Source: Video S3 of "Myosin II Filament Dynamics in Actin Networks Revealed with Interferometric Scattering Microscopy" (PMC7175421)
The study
The authors rebuild a minimal actin and myosin network on an artificial lipid membrane on glass, with no cells, and image it without labels by interferometric scattering (iSCAT) microscopy.

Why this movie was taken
It belongs to the characterisation of the membrane-bound actin layer. Purified chicken muscle actin filaments are tied to a supported lipid bilayer by a linker protein (HKE: His-tag plus the ezrin actin-binding domain), which is too small to see. There is no dye: grey level is interferometric contrast, which scales with mass, and filaments appear darker than background. The median image of the sequence has been subtracted to remove signal that stays constant, so the picture does not show the whole network. The filament of interest is short (about 1 µm in the video title, 0.4 µm in the related figure legend). Single panel; printed clock 0 to 137 s, 276 frames (about 0.5 s apart if evenly spaced); scale bar 1 µm. The laser is probably 445 nm, but this is not stated for this movie.

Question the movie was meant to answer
How does a short membrane-tethered actin filament behave over time within the surrounding actin network?

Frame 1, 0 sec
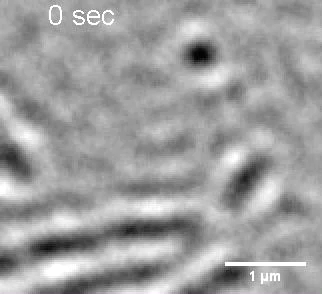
This is a stripped-down model of the cell cortex: purified actin filaments lie on a fluid lipid bilayer, held by HKE, whose ezrin domain grips actin while its His-tag binds the membrane (in such assays, usually through nickel-chelating lipids). Because the linkers can diffuse within the bilayer, a tethered filament should be confined to the surface yet able to slide and rotate along it. Actin is stiff over roughly 10 µm, so a sub-micrometre filament should move as a rigid rod, and with few linkers and little drag it should wander more than long neighbours. The movie tests how freely it does so, and whether surrounding actin hinders or guides it.

At the start, a short, straight rod, apparently about 0.7 µm long including optical blur, lies obliquely near the end of a longer, gently curved filament or bundle; it is the likeliest filament of interest. More elongated actin lies below and at the left edge. The compact, strongly scattering spot above has no resolvable length, so it could be a very short filament, an aggregate or a vesicle. Since constant signal was subtracted, apparently empty membrane may still carry immobile actin, and the bright flanks are probably interference lobes or subtraction imprints. One frame cannot yet show motion.

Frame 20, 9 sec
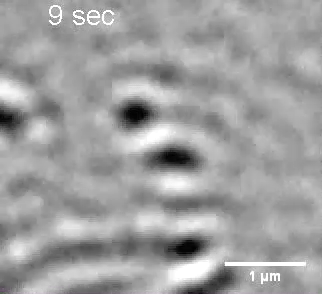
The short actin rod and the compact scatterer are wandering across the bilayer while the long filaments stay roughly in place, as expected if the HKE anchors are mobile and drag grows with filament length. The oblique rod, still the likeliest filament of interest, ends nearly 1 µm from where it began. It turns by about 30° in a typical half second and by nearly 90° in the largest such turn, passing through alignment with the long filament at 1, 3-4 and 5-6 s but leaving it each time, so it was not stably crosslinked there. That repeated alignment might reflect steric guidance or just chance.

The compact scatterer has travelled about 1.1 µm in 9 s, backing up on the way. It is slightly oval, with its long axis pointing different ways, so it may be a very short rotating filament or a small aggregate. The long filament bows and flexes near its end.

Thermal motion suffices to explain this. The two small objects have converged from about 1.7 to 0.7 µm, but one approach does not show attraction, and a local flow cannot be excluded.

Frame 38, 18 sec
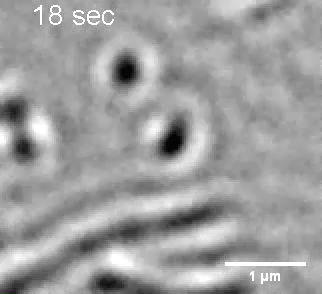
The short actin rod and the compact scatterer meet and part without sticking. By 11 s they lie about 0.6 µm apart, centre to centre, with neighbouring ends almost touching. By 12 s the compact one has jumped back about 0.6 µm while the rod moved only about 0.1 µm, which weakens the ideas of attraction and of a shared flow.

The rod swings back and forth, once by about 70° in half a second, yet ends only about 0.25 µm from where it started. Such reversals, without persistent travel, are what thermal rotation and sliding on mobile HKE anchors would produce. The compact scatterer moves faster, with diffusion near 0.015 µm²/s against roughly 0.009 for the rod here, as expected if it has fewer linkers and less drag. Its signal is at least as strong as the rod's, so it is probably not simply a shorter single filament; a small clump of actin is one guess.

The long filament stays but is not rigidly pinned: it bows near 15 s, then its end swings sideways by a few tenths of a micrometre. Thermal bending of a sparsely tethered actin filament could explain that, so the barrier formed by its neighbours probably fluctuates too.

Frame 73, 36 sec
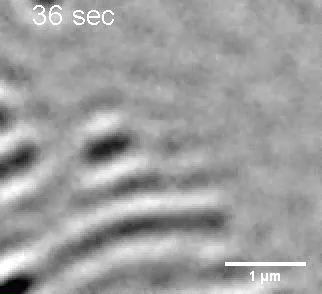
The tethered rod keeps tumbling without binding its neighbours. It switches between steep, oppositely tilted and nearly flat orientations, often turning more than 60° within 3 s, so it loses memory of its direction in about a second. Its centre takes reversing steps, from almost none to about 0.3 µm per half second, throughout the interval, and nets about 0.8 µm. These moves fit thermal motion on mobile HKE anchors, with rotation more conspicuous than travel.

The compact scatterer has drifted to the edge of view by 24 s, while the rod remains, which supports the rod as the filament of interest. At half its peak contrast the rod is about 0.5 µm long, not far from the 0.4 µm in the figure legend.

By 36 s the rod lies roughly parallel to the long filament, but about 1 µm away, so direct steric alignment is unlikely unless subtracted actin lies between. The long filament bends, and its visible end withdraws about 0.3 µm, then re-extends by 33 s, probably by sliding along its own axis.

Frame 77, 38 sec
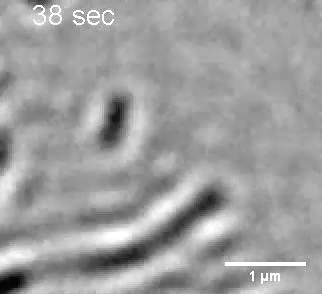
The long filament has reversed its curvature, and thermal bending is enough to explain this. Its middle bulges toward the rod at 36 s, passes through a nearly straight shape, then bows the other way by 38 s, shifting about 0.35 µm while its tip swings about 0.3 µm in the opposite direction. Its direction changes by roughly 35–40° along the visible 2–2.5 µm, close to what a single actin filament with a 10 µm persistence length should show. That favours a single filament over the bundle I had allowed for, since a tightly coupled bundle would be stiffer.

The rod turns about 80° in 1.5 s, then swings partly back, while its centre slides about 0.3 µm away from the long filament. Its parallel alignment at 36 s disappears at once, so it was probably chance. Both actin filaments and one at the left edge first turn in the same sense, hinting at a shared flow or hydrodynamic coupling, but the rod's reversal while the long filament keeps bending argues against simple common rotation.

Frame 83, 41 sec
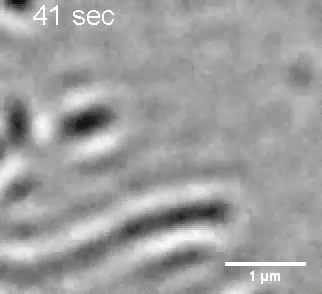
The long filament bends back, so its reversed curvature at 38 s was transient, as thermal bending predicts. Its free part first straightens over about 2 s. Then, within about half a second, the tip swings from roughly 30° to nearly flat and the outer part bows toward the rod, while the part nearer the edge still curves the other way. Such an S-shape is a higher bending mode, which relaxes faster than the bending of the whole filament.

The rod turns about 50° overall and slides about 0.35 µm, ending roughly parallel to the nearest part of the filament but about 1.4 µm away, too far for direct contact to align it. Their timing differs: the rod turns mainly earlier and barely moves as the tip swings, which weakens the shared-flow idea.

A second rod-like piece of actin, perhaps a short filament or the end of a longer one, enters from the edge, coming within about 0.4 µm of the rod's near end. No contact is resolved, so it could hinder the rod's sliding next.

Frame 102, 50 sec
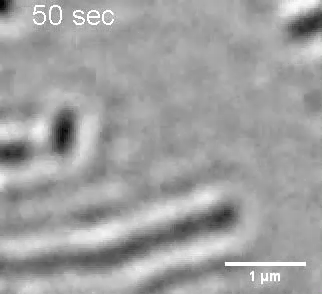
The rod and its new neighbour move as a loose pair that twice joins end to end and comes apart again. The neighbour is itself a short filament, about 0.7 µm long with blur. The centres stay mostly 0.65-0.9 µm apart, but at 46-47 s the two swing into line and form a single straight shape about 0.9 µm long, and at 50 s a single curved one. Each merger lasts one frame at this sampling, and within half a second the pair is separate again. Brief end contact or overlap below the resolution fits this; stable annealing or a crosslink does not.

Their angles change independently at other times, and around 48 s they turn in opposite senses. The rod rocks by up to about 40° either side of flat until 47 s, then turns about 80° in 3 s, so the neighbour did not lock its direction. From 46 s both shift 0.3-0.45 µm toward the long filament, by local flow or chance.

The long filament's tip swings about 0.45 µm sideways, and an S-shape returns at 49 s and largely straightens within about 1 s, supporting thermal bending. At the far edge, another piece of actin slides in and swings through roughly 55°.

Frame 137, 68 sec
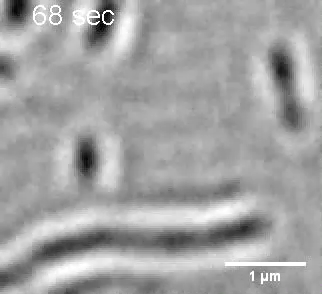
The loose pair has come apart, so neither a lasting bond nor a crosslink holds these short actin filaments together. They lie parallel at 56 s, about 0.8 µm apart, then turn to different angles and separate to about 1 µm by 59 s; the neighbour has left view by 62 s. The rod keeps tumbling on its HKE anchors, by some 30–85° between sightings 3 s apart, while its centre takes uneven steps of 0.1–0.4 µm and nets only about 0.45 µm in 18 s. These steps suggest diffusion near 0.005 µm²/s, below the compact scatterer's, although so short a stretch of a random walk gives only a rough value.

The long filament's tip has advanced about 0.4 µm, most of it between 56 and 59 s. It recoils partly by 62 s, so sliding and straightening fit better than growth. By 68 s its middle bows toward the rod, which points at it and leaves a gap of about 0.7 µm from its near end.

The actin at the far edge is also a short filament, about 0.75 µm long. By 68 s it looks two-lobed and about 1 µm long; a second piece was close at 65 s, so end-to-end contact is possible, but joining is unproven.

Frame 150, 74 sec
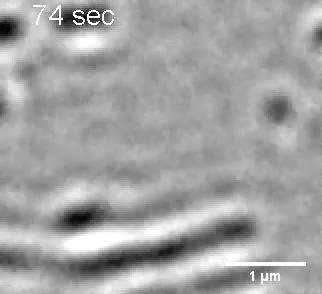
The rod now approaches the long filament and lies alongside it, but without visible binding. From 68 to 71 s its centre closes in by about 0.6 µm in successive steps while it turns through roughly 60°. It is nearly parallel to the filament by 72 s, and a centre-to-axis gap of about 0.55 µm persists to 74 s. That approach is long for my diffusion estimate of 0.005 µm²/s, so the estimate may be low or a brief local flow may contribute. Steric contact should not reach across such a gap, so the alignment may be chance or guidance by actin hidden by the subtraction.

The filament's middle bows away by about 0.35 µm while its tip withdraws only 0.2 µm, so any flow was uneven, and bending on sparse, mobile anchors still explains the shape.

At the far edge, the two-lobed object comes apart by 69 s. A short filament swings off and leaves, while a weaker scatterer stays behind, so the 68 s shape was a transient encounter rather than lasting joining.

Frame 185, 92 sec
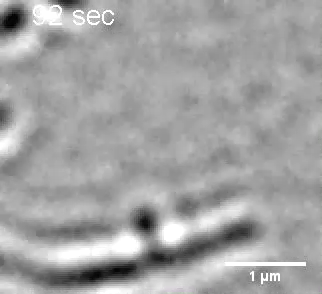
The rod now wanders along the long filament's flank, still tumbling, and its near end twice reaches the filament without being caught. At 75-76 s it swings steep and one end merges with the filament's signal, its centre only about 0.35 µm from the axis; by 76.5 s it has swung off. At 91 s it again stands almost perpendicular with its end on the filament, centre about 0.45 µm away. Touching or a close overlap would look alike. The apparent break in the filament at 91-92 s is probably interference between overlapping signals, not severing.

Between these encounters the rod is near-parallel at 79-80, 83, 85-87 and 90 s, but tilts by 30-75° in between, so guidance by the filament is not shown. Its centre stays about 0.5-0.9 µm from the filament and nets about 0.8 µm along it. Its steps suggest diffusion near 0.01 µm²/s, so no flow is needed and its tethering looks unchanged.

The long filament's outer part curls toward the rod at 80–83 s, then straightens, while its tip stays within about 0.2 µm. Beyond it, another short filament also rotates, at different angles.

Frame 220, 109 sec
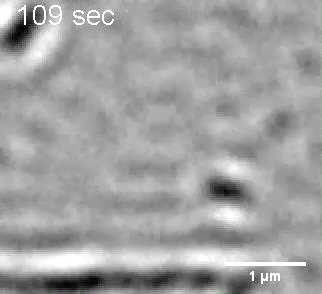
The rod leaves the long filament's flank, so the end-on contact or overlap at 91-92 s was not lasting binding. By 95 s the gap from its centre has roughly doubled to just over 1 µm, and it stays about 1–1.4 µm afterwards. The long filament is continuous again within about half a second, supporting interference rather than severing as the cause of the apparent break.

Away from its neighbour the rod tumbles just as freely, often by more than 20° in half a second, and at 109 s it lies within about 15° of the filament's direction from 1.1 µm away. That weakens the guidance idea. Its centre nets about 1.1 µm and keeps moving by up to 0.25 µm per half second; stretches with little net travel, such as 95–98 s, come from steps that cancel rather than from arrest. Diffusion near 0.009 µm²/s on mobile HKE anchors fits, without a need for hidden obstacles.

The long filament's outer part swings about 0.5 µm away from the rod between 95 and 98 s, then stays fairly flat, consistent with thermal bending. At the far edge, a short filament reverses its tilt between 106 and 109 s.

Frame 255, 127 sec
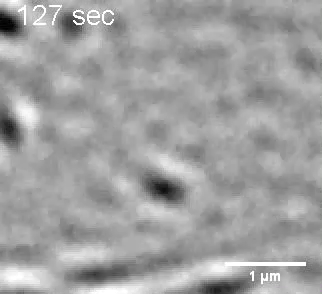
The rod still diffuses and rotates on its mobile HKE anchors, so more than two minutes of wandering has brought neither lasting binding nor trapping. Its centre moves about 0.4 µm toward the long filament by 112 s, nearly stalls until 121 s, then jumps about 0.55 µm away by 124 s, netting roughly 0.8 µm. These uneven steps again suggest diffusion near 0.008 µm²/s. During the slow phase the rod still turns about 90° between 115 and 118 s, so rotation was not blocked and the stall looks more like chance than capture. Its fainter contrast at 124 s is probably blur from movement, as it keeps its length and largely recovers.

The long filament's nearer part bows out of view at 112 s, then its middle arches back toward the rod by 115 s, as thermal bending would do. Later arcs above it are partly interference lobes, so its exact gap to the rod is uncertain. At the far edge, one short filament tumbles and a second enters by 124 s.

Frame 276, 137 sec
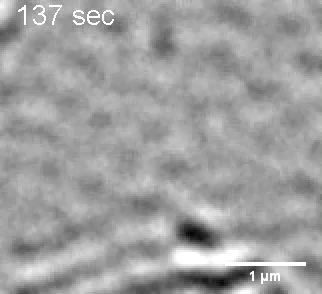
The rod returns to the long filament and escapes again, so this encounter too ends without lasting binding. Its centre moves about 0.8 µm toward the filament by 130 s. At 131-132 s it lies about 0.4 µm from the filament's apparent axis, with one end close enough that blur could hide a touch. At 132 s the rod stands steeply against it, then slides about 0.9 µm along its flank by 136 s and recoils about 0.4 µm by 137 s.

It turns by up to 80° in half a second and keeps changing direction to the last frame, so even beside its neighbour it was not locked in angle. The steps suggest diffusion of about 0.013-0.018 µm²/s, on the high side for this rod but within the scatter expected of so short a stretch of a random walk.

The filament's course is uncertain here because interference lobes run beside it. At the far edge, a short filament swings nearly flat by 132 s and leaves view by 134 s. Across the movie, the short actin filament behaves as a mobile tethered rod, while its long neighbour mainly bends.

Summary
Purified actin filaments lie on a lipid bilayer, held by HKE linkers whose ezrin domain grips actin and whose His-tag binds the membrane. The short rod's movements fit thermal motion on linkers that move within the fluid bilayer: it stays at the surface but slides and rotates. It forgets its direction in about a second, while its centre takes uneven, reversing steps, ranging about 2.5 µm from its start by 49 s yet ending only about 0.9 µm away at 137 s. It travelled with a second short filament at 41–61 s, joined it end to end for single frames at 47 and 50 s, and parted from it. It stayed beside a long filament from 70 to 93 s, with its end on or very near it at 75–76 and 91–92 s, and returned at 130–137 s, always without lasting attachment. The long filament stayed nearby but bent, reversing curvature at 36–38 s and sliding slightly along its axis. No motor activity or severing needs to be invoked. The rod can be followed frame by frame; only during the mergers at 47 and 50 s could two similar rods have been exchanged.

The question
Largely answered for this one filament. It stays membrane-associated but mobile: its mean squared displacement grows in proportion to time from 0.5 to 10 s, giving diffusion near 0.009 µm²/s, with rotation near 0.3 rad²/s. That is ordinary diffusion without visible caging, and its quietest periods are no quieter than a simulated random walk. The frames at 0, 36, 50, 92 and 137 s show its changing position and orientation; those near 47, 50, 75, 91 and 131 s show that encounters did not capture it. Guidance by the long filament is not shown: the rod lay within 20° of it in about half the frames at 70–93 s, but in about a third of those before 70 s, mostly farther away. Median subtraction hides static actin, there is no linker-free control, and HKE is invisible, so tethering is inferred. The rod measures about 0.45–0.55 µm at half its peak contrast, near the 0.4 µm of the figure legend. It looks slightly shorter late in the movie; slow shortening, a change of focus or an exchange at 47–50 s could each explain that.

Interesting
1. The rod moves over a hundred times more slowly than molecules tethered to good bilayers in a similar assay, where mobility exceeds 1 µm²/s (PMC7616522). The authors estimate 3600–5700 HKE per µm², so many linkers could hold one filament; friction between linkers and glass could add drag. I am confident of the slowness, not its cause. Vary HKE density and filament length, and measure linker diffusion with a dye.

2. The rod moves about twice as fast along its axis (0.012 µm²/s) as across it (0.0055; 95% range of the ratio 1.6–2.7). Fluid drag on a thin rod could do this, and so could actin slipping through its linkers: ezrin complexes slide along actin over micrometres in an optical trap (PMC9355349). I am fairly confident of the preference, not of its cause. Track many rods of different lengths at several HKE densities; linker slippage should depend on the linker's grip.

3. The long filament bends, including S-shapes at 41 and 49 s, while staying near its place. The curvature suits a single filament with the persistence length of about 9 µm measured for bare actin (PMC3989245), and suggests sparse or mobile anchors; I am moderately confident of thermal bending, less so of anchor spacing. Analyse bending modes at different HKE densities and in a gel-phase bilayer, where anchors should be nearly immobile.

